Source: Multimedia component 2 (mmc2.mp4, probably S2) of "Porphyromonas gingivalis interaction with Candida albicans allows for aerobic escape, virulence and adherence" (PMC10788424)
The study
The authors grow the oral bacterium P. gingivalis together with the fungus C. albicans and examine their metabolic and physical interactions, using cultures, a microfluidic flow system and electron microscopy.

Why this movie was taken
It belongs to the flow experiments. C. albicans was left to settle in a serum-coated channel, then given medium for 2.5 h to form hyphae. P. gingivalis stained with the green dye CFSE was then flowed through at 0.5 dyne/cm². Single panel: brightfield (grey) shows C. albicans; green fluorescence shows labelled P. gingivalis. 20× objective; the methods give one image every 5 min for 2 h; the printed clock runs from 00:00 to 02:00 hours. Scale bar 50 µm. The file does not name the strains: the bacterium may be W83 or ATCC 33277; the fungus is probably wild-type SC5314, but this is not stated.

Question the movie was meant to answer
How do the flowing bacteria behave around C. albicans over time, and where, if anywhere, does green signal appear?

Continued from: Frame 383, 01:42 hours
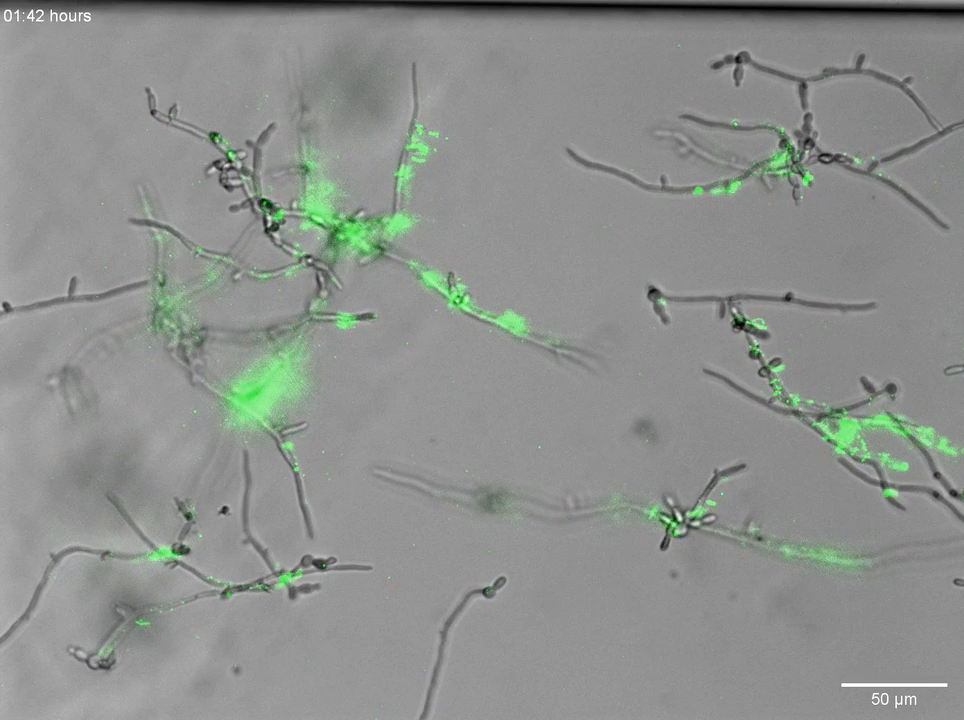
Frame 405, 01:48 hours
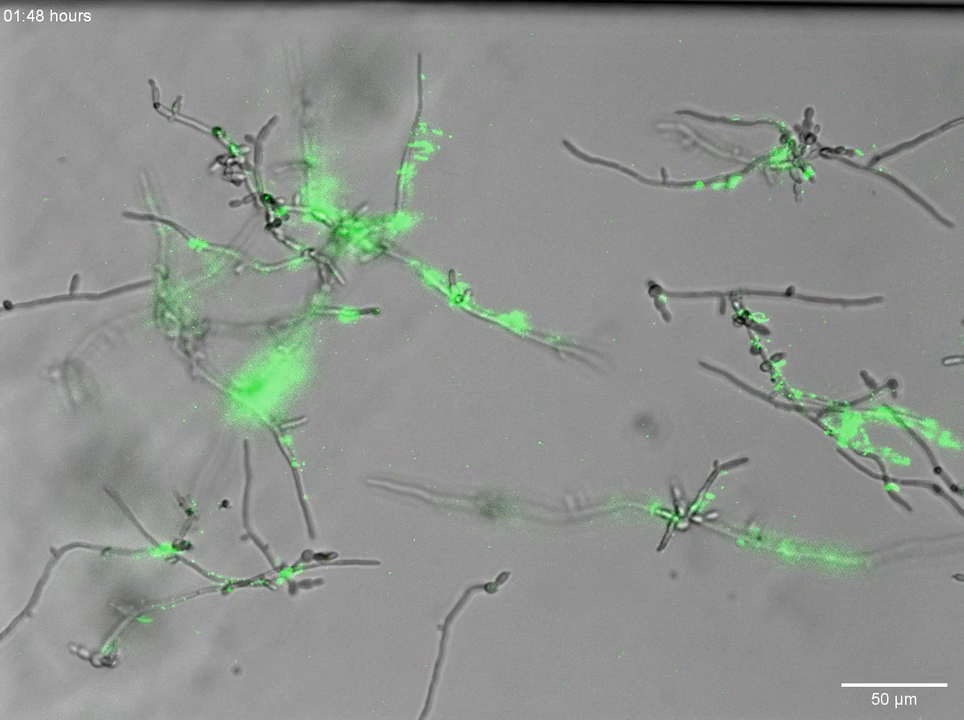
Flow removes a nearly bare, branched *Candida* between 01:46 and 01:48, while the colonised multi-branched fungus it overlapped stays in place with its *P. gingivalis* deposits. The lost filament leaves no blurred trace, so it was probably swept away rather than lifted out of focus. Its side-branch contact with that fungus's mother cells was therefore not a firm joint. With almost no bacterial load, this loss points to weak fungal anchorage, with drag on the long hypha itself sufficient to release it.

*P. gingivalis* still accumulates. A compact clump appears on a hypha of the central network by 01:44 and persists, probably an arriving aggregate or fast local recruitment. Along the long raised filament, the CFSE patch becomes denser and extends toward the mother-cell cluster. The large raised clump gains about another tenth in labelled area over these six minutes, so it is still collecting bacteria, although focus could contribute.

Several remaining tips advance about 0.5–0.7 µm/min.

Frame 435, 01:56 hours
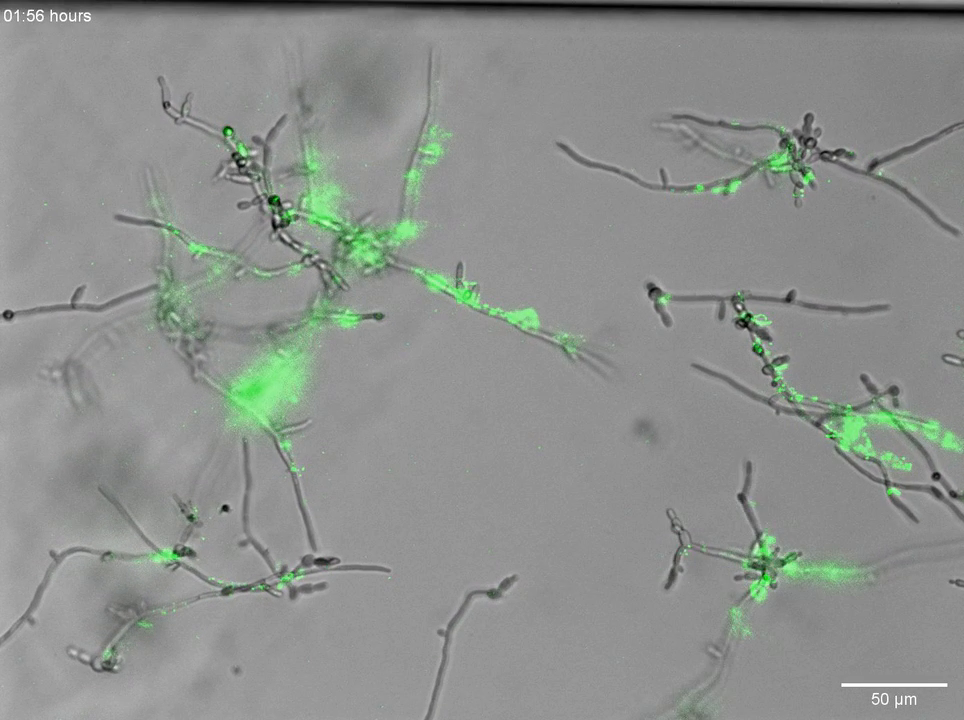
Flow drags the long, raised, colonised *Candida* to a new position, and most of its visible *P. gingivalis* goes with it. Its upstream arm swings about 60 µm by 01:50 and lies across the bare isolated hypha, then creeps until 01:54. By 01:56 it has cleared that hypha without displacing it or leaving visible CFSE, so brief contact did not transfer a detectable load.

In that last step its mother-cell cluster shifts about 37 µm downstream, up to a labelled clump on the downstream filament that itself does not move. Two chains of bud-like cells and a straight filament stay behind at the old position, and these were already visible there at 01:54. What looked like one fungus was therefore two overlapping ones, and the first has slid along the second's filament. The hold between them was loose, despite bacteria on both. The brighter clumps around the cluster probably reflect this crowding and sharper focus more than recruitment.

Near the end of the filament downstream of the dense tangle, a CFSE patch becomes more distinct, while the large raised clump changes little. Several tips still advance about 0.35–0.65 µm/min.

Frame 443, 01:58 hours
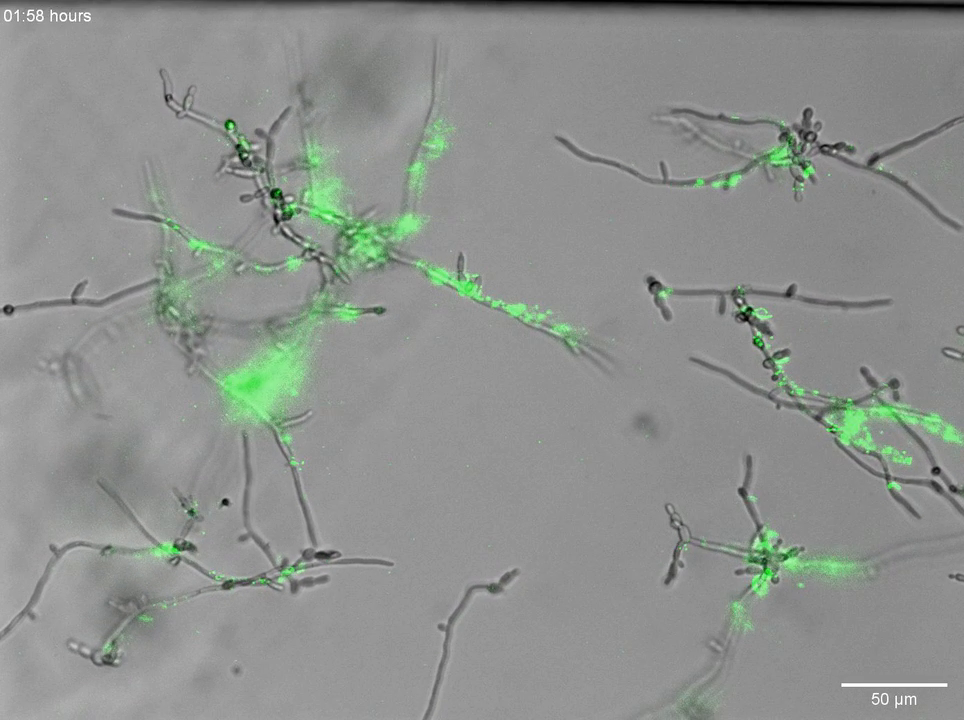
Flow now stretches and fragments a *P. gingivalis* clump on the filament downstream of the dense tangle. At 01:56 one compact CFSE mass about 12 µm wide sat on this hypha. By 01:58 a smaller core remains, with fragments strung over roughly 18 µm toward the patch near the hypha's end. The hypha itself barely moves, so shear probably overcame the bonds between bacteria while those close to the wall held on. Some fragments sit slightly off the filament, perhaps still tethered by unresolved material. The total labelled area hardly changes, so the cells have been spread out rather than clearly lost.

In the same step the patch near the hypha's end, faint before, becomes a distinct clump about 5 µm across. It lies directly downstream, so it may have caught cells shed from the clump, though sharper focus or a separate arrival is possible. The large raised clump changes shape slightly without clear growth.

Several *Candida* tips still advance about 1–1.5 µm, so extension persists alongside the colonised hyphae.

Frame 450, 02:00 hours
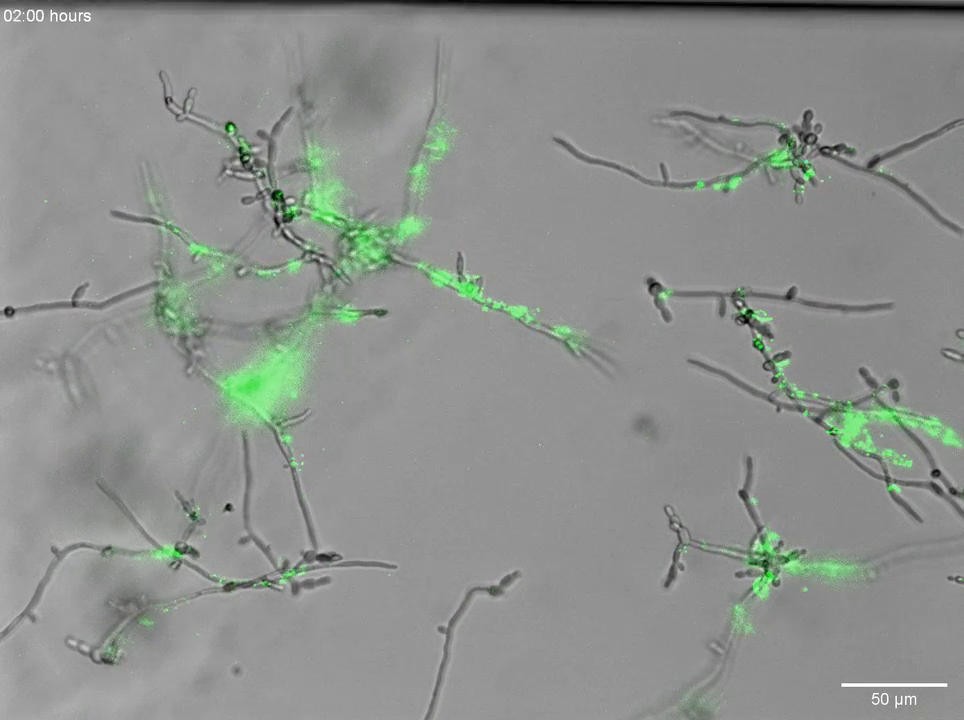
*P. gingivalis* ends the two-hour run in patchy deposits on the *Candida* network, and only one deposit clearly changes in this step. Downstream of the dense tangle, the fragments strung out at 01:58 are mostly gone by 02:00. A compact clump about 10 µm wide remains, with a nearly bare stretch of hypha between it and the patch near the hypha's end. Its labelled area falls by about a fifth, so flow probably carried some loose cells away, although an elastic aggregate pulling back together could explain part of the change.

The large raised clump and the convergence network hold their places, so these aggregates tolerate the shear over this step. Several tips advance about 1–2 µm, though slight drift may add to this, and hyphae still extend alongside attached bacteria. An isolated hypha and most of the floor remain nearly bare. Colonisation therefore favours fungal surfaces, but unevenly; the movie cannot identify the adhesins or matrix responsible.

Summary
*Candida albicans* forms a hyphal scaffold that intercepts non-motile *Porphyromonas gingivalis* carried by flow. At 00:00 the germinated fungi carry no visible CFSE signal. From 00:04, labelled specks and clumps lodge on a few hyphae, and a 10 µm mass that appears at once on a mother cell at 00:52 shows that some bacteria arrive already aggregated. The largest clump grows about fivefold in area between 00:32 and 00:48. *P. gingivalis* needs more than four hours per generation even in rich medium (PMC2637884), so captured cells probably recruit others by coaggregation. By 01:28 dense masses occupy raised, crossed and branched hyphae, and some span neighbouring filaments. The largest clump pauses from about 01:22 to 01:34 and then spreads again; it and the total labelled area level off only after about 01:48.

Flow also remodels the scaffold. It shifts converging hyphae as their deposit opens out at 00:42, fungi swing with attached bacteria at 01:00 and 01:12, two lightly colonised ones disappear at 01:16–01:18 and 01:46–01:48, and a long colonised fungus is dragged along another's filament by 01:56. Weak fungal anchorage may therefore limit how long a deposit lasts. *Candida* keeps growing throughout: one isolated hypha lengthens by about 50 µm over two hours, at about 0.33 µm/min at first and nearly 0.5 µm/min in the last 50 min.

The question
The movie answers the descriptive question clearly: flowing *P. gingivalis* accumulates on or around *Candida*, while the floor between fungi stays nearly bare. The 00:00, 00:48, 01:28 and 02:00 frames show this progression. Signal appears on hyphae and mother-cell clusters, and in aggregates trailing off filaments, but very unevenly. Clumps at mother cells are notable because earlier work rarely saw bacteria bind yeast-form cells (PMC5915736); aggregates caught at hyphal bases could explain them. Many deposits persist under 0.5 dyne/cm², although others shrink or move.

The movie only partly explains why. Specific adhesion, snagging and coaggregation cannot be separated, and it includes no adhesin mutant, bead control or bacteria-only channel. CFSE intensity does not give cell number or viability, and focus changes affect apparent clump size.

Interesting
1. Faint unlabelled threads trail from converging hyphal tips by 00:02, before any CFSE is seen there, and labelled networks later extend downstream of the same place (00:48–02:00) and hold together under shear. The first strands were therefore not made by the labelled deposit; they may be DNA, other polymer or fungal wall material that traps bacteria. I am confident of the order, but not of the material. DNA and polysaccharide stains, DNase, and bacteria-free flow would help.

2. One isolated hypha stays almost bare for two hours while others collect large masses. Height in the flow, early seeding or uneven Als3 display could explain this. The difference is clear; its cause is not. Three-dimensional imaging with Als3 staining, *als3* mutants and inert beads could separate these.

3. Short lateral and oval outgrowths appear on many fungi, especially around mother cells by 01:28–02:00, including lightly colonised ones. They may be young branches or yeast buds, perhaps reflecting normal maturation rather than a bacterial effect. I am confident they form, but unsure of their identity or trigger. Longer imaging with wall and septum stains, against a bacteria-free channel, would test this.

